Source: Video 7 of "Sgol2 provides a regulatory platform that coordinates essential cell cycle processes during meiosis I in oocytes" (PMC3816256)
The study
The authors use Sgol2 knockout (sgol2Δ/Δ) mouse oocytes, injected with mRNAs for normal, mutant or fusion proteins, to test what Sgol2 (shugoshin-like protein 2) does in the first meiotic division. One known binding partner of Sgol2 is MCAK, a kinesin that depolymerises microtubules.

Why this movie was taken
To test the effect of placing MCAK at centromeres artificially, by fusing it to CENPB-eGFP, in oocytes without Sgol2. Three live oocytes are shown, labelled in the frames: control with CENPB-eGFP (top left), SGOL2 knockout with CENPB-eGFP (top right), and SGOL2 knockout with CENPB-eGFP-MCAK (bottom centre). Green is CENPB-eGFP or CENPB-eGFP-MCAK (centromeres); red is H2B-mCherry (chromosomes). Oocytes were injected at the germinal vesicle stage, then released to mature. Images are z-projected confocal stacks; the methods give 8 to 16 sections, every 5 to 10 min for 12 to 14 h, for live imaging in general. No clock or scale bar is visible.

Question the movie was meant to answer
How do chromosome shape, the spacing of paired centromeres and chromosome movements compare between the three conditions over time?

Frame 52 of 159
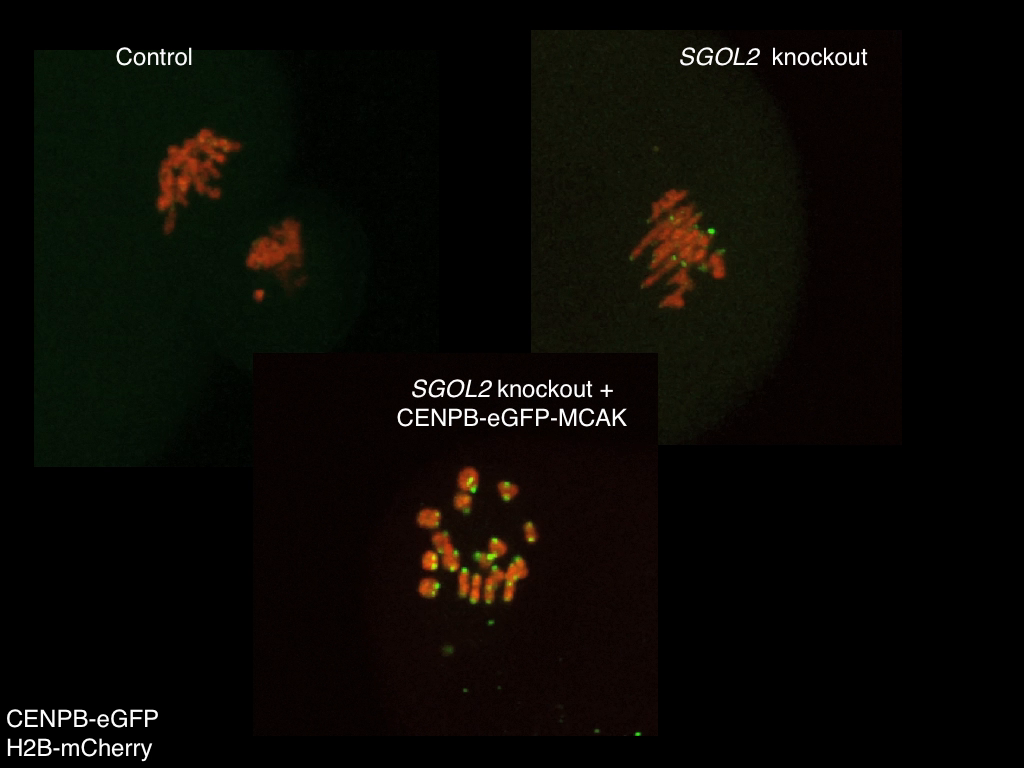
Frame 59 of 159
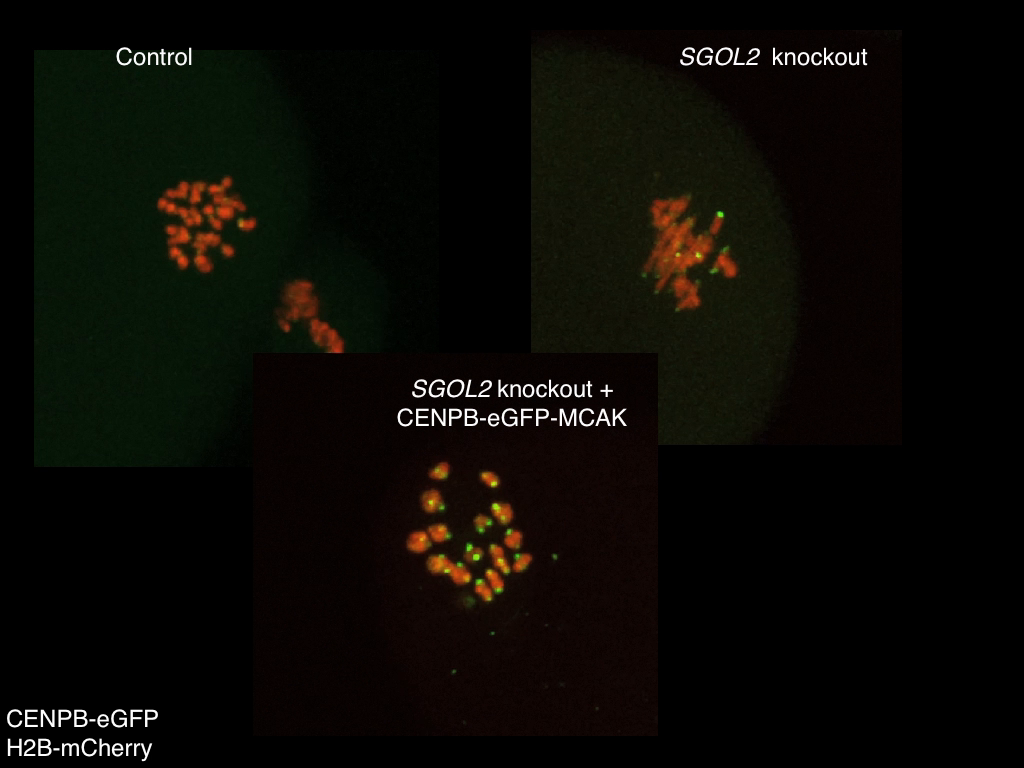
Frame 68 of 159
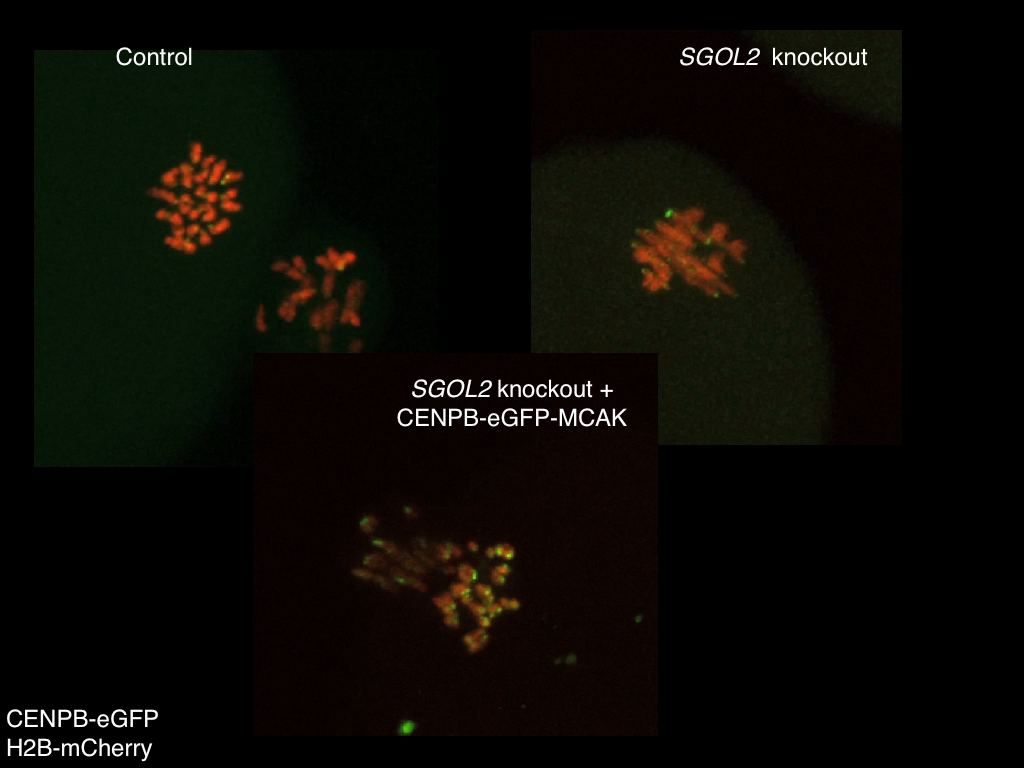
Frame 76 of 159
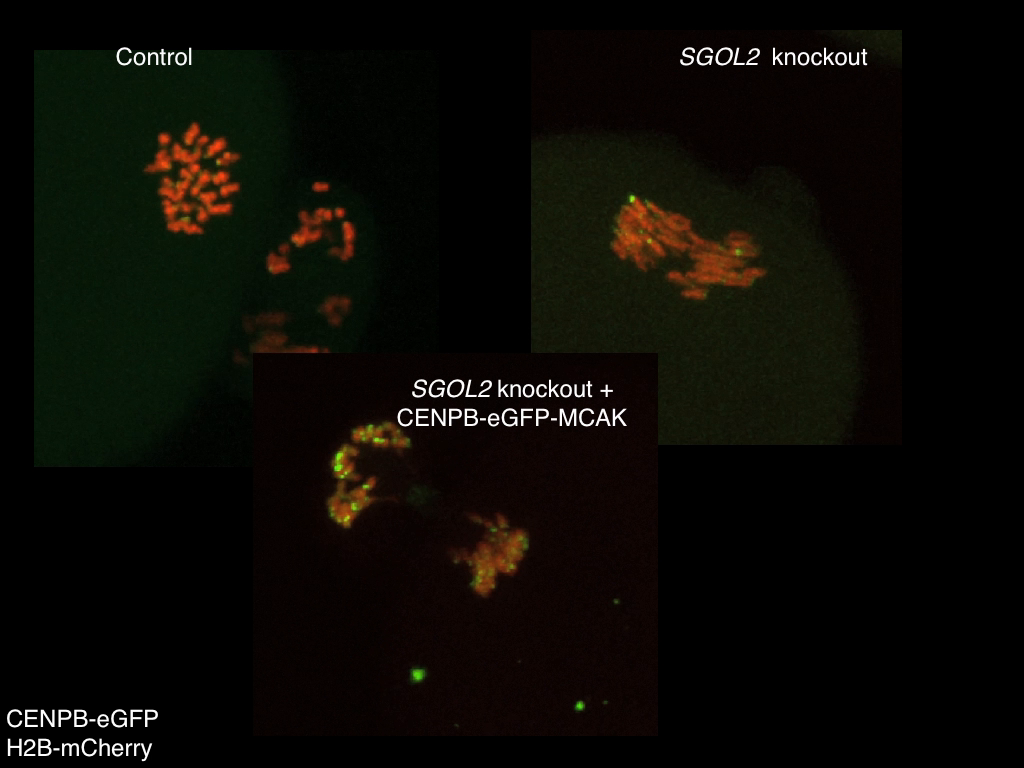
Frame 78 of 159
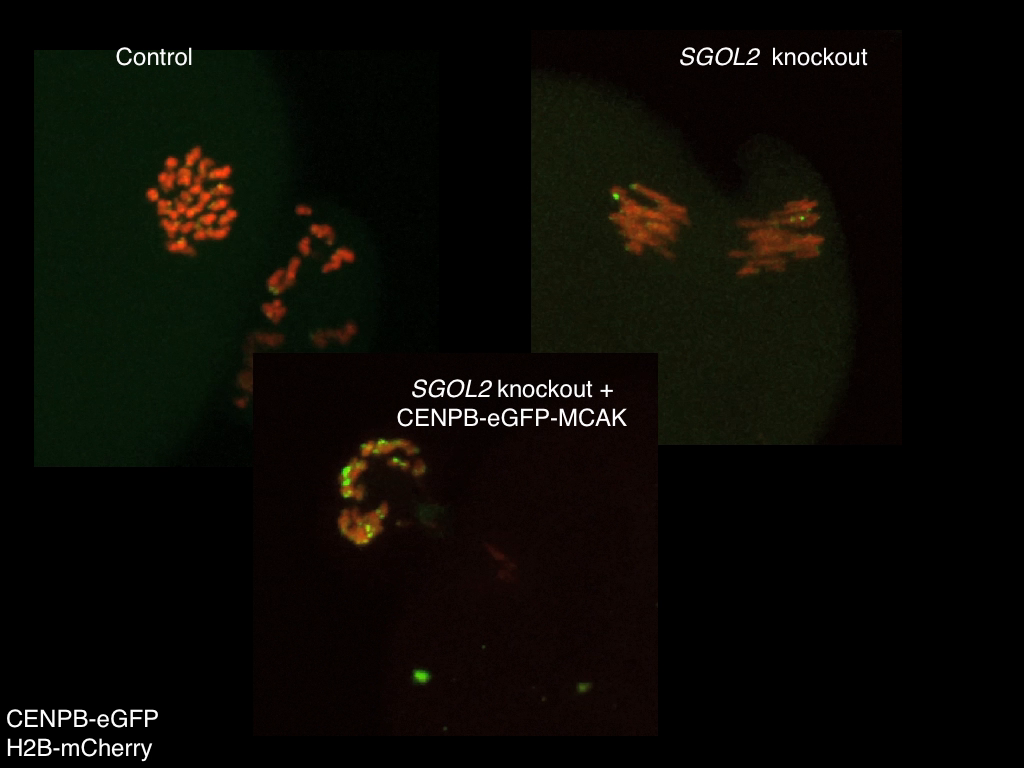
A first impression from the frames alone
Anaphase I begins abruptly from an open ring with no visible plate. Frames: the bivalents are compact and paired in an open ring at 64, with several foci pairs facing inward; by 68 they have broken into two groups. No plate appears first. Established: the mouse oocyte checkpoint responds weakly to a few misaligned bivalents (PMC3898714). Inference: here many looked unaligned, so the checkpoint may have been satisfied by attachment without stretch, or bypassed. Sgol2 loss or MCAK could each contribute.

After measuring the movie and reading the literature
Chromosome pairs share direction, but no flat plate
In one oocyte without Sgol2 and with MCAK tethered to its centromeres, the chromosome pairs point the same way just before they separate, but they form a loose hollow ring that does not look like a flat plate in projection; without depth images it is untested whether they were truly unaligned.

The first reader saw an open ring of compact bivalents split into two groups with no plate, and suggested that the checkpoint had been satisfied without stretch, or bypassed. This is one oocyte, and what the idea most needs (depth images, a spindle label, Mad2 or securin) is absent, so alignment in 3D and the checkpoint remain untested.

The ring and the split are real. The suddenness is mostly sampling: 159 frames hold about 60 distinct images, and the control also goes from plate to separating sets in one step.

Was there a plate? A plate seen end-on looks like a disc or ring, and control Video 1 shows a rounded array turn into a side-on plate. I first took the MCAK ring for such a tilted plate, and two results bear on that. For it, the centromere pairs are not randomly oriented: blind pairing through chromatin beats a random-rotation null at 5 of 6 time points from frame 52 to 64, and the shared axis turns from 90 to 36 degrees, meeting the separation axis of 29-35 degrees. Earlier automatic measures were weaker or negative. Against it, the group is longer along that axis than across it at 5 of 5 time points (ratio 1.08-1.25), whereas control plates are shorter along theirs at 4 of 4 (0.80-0.85). A flat round plate cannot look like that from any angle. Shared orientation also exists at 11-16, when the chromosomes are plainly scattered, so it does not by itself mean alignment.

My reading is therefore narrower than either starting position. Most resolved bivalents were co-oriented, but they lay in a loose, hollow or curved belt and not in a compact plate. Its centre was sparse compared with MII discs. A far-off bivalent seen at 40-49 was no longer isolated from 52. An end-on, irregular ring with unresolved bivalents could still mimic this, since only 14-16 of 20 are resolved.

The paper prints the array as metaphase I and a matching anaphase still. It says tethered MCAK did not accelerate bi-orientation, and over 90% of 30 fixed oocytes have at least one abnormal attachment. It does not discuss plate shape or anaphase timing here. That the meiosis I checkpoint tolerates some misalignment is known (PMC3898714), and unstretched bivalents at the equator rim are known after Kif11 reduction (PMC12457643). What is left as new is a single case: anaphase from a loose ring of co-oriented, unstretched bivalents. Why it happened, and whether the checkpoint was satisfied or bypassed, cannot be told from this movie.

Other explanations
1. An ordinary flat plate, merely tilted (projection only): 0.20. For: Video 1 shows an end-on array becoming a side-on plate; pairs co-oriented. Against: group longer along the shared axis, 5 of 5. I favoured this in my first draft; the shape test came out against it. 
2. Many bivalents truly not bi-oriented, with the checkpoint weak or bypassed: 0.20. For: scattered until about 49; Fig. 8B, over 90% of 30 fixed oocytes with at least one lateral/merotelic attachment or stretched centromere; co-orientation alone does not prove bi-orientation. Against: shared axis matching the separation axis; two coherent masses separate; one abnormal attachment is not many. 
3. Movie artefact (repeats, splice, bleaching, saturation): below 0.02. Frames repeat but distinct acquisitions change continuously; 8 or fewer saturated pixels just before anaphase; brightness recovers after the dip at 66. 
4. Something else, including a few peripheral misattached bivalents on a normal plate: about 0.03-0.05. A curled chromosome trails the lower group at 71-73. 
Sgol2 loss alone is not favoured: 1 of 1 CENPB-eGFP knockout oocyte here and 1 of 1 in Video 2 show stretched side-on plates, but n = 1 each and viewing angles differ.

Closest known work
Nearest opened: PMC3898714 (passages). Same: the meiosis I checkpoint responds weakly to a few misaligned bivalents, and chromosomes can separate without first forming a plate. Differs: there, univalents or chromatids after Cdc20-R132A or TEV cleavage; here, intact co-oriented bivalents. Its reference list includes papers whose titles say anaphase is predicted by attachment but not bivalent alignment or tension, and that the checkpoint is uncoupled from chromosome position (not opened, search at a check did not return them). They would make the general idea known.
PMC12457643 (opened, passages): prometaphase belt at the equator rim; unstretched bivalents stay in the outer equator of Kif11-haploinsufficient oocytes, with anaphase delayed or blocked. Differs: here anaphase goes ahead. 
PMC3220673 (opened, passages): argues for a robust checkpoint. 
PMC3816256 (source, opened): same movie; not discussed as above. 
PMC3748344 (abstract opening only): MCAK in lateral to end-on conversion in human cells.
Left as new: only the loose hollow array of unstretched, co-oriented bivalents at anaphase onset under tethered MCAK, in 1 oocyte.

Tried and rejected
Withdrawn: my first reading, that the ring is simply a tilted plate, because the group is longer along the shared axis at 5 of 5 time points. Also withdrawn: that shared orientation shows a plate, because it is already present in the scattered group at 11-16.
Measurements against co-orientation: nearest-neighbour pairing, R 0.25-0.48 at 54-64, below its 95% null of 0.54, since it also pairs sister foci; sector autocorrelation, within its null at all 9 time points tested except 30, which just exceeds it; autocorrelation side-peak, above the 95% null at only 2 of the last 5 time points (56, 59) and giving 90 deg at 64. Hand pairs within 30 deg of the anaphase axis were only 3 of 11 at 54 and 5 of 14 at 56, since the axis was still turning. 
Blob axes disagree late: 9 deg at 61 and 4 deg at 64, where chromosomes touch. Red-channel autocorrelation in control and knockout failed as a positive control. The two-cluster fit at 66 gave 119 deg because the sets overlap; not used. Hollowness is not clean: one MCAK daughter has inner filling of 0.01-0.27 against 0.29-0.43 in the ring over 73-85, nearly equal at 85. Knockout plate ratio was also near 1 at 68 and 71. No micrometre conversion, as there is no scale bar.

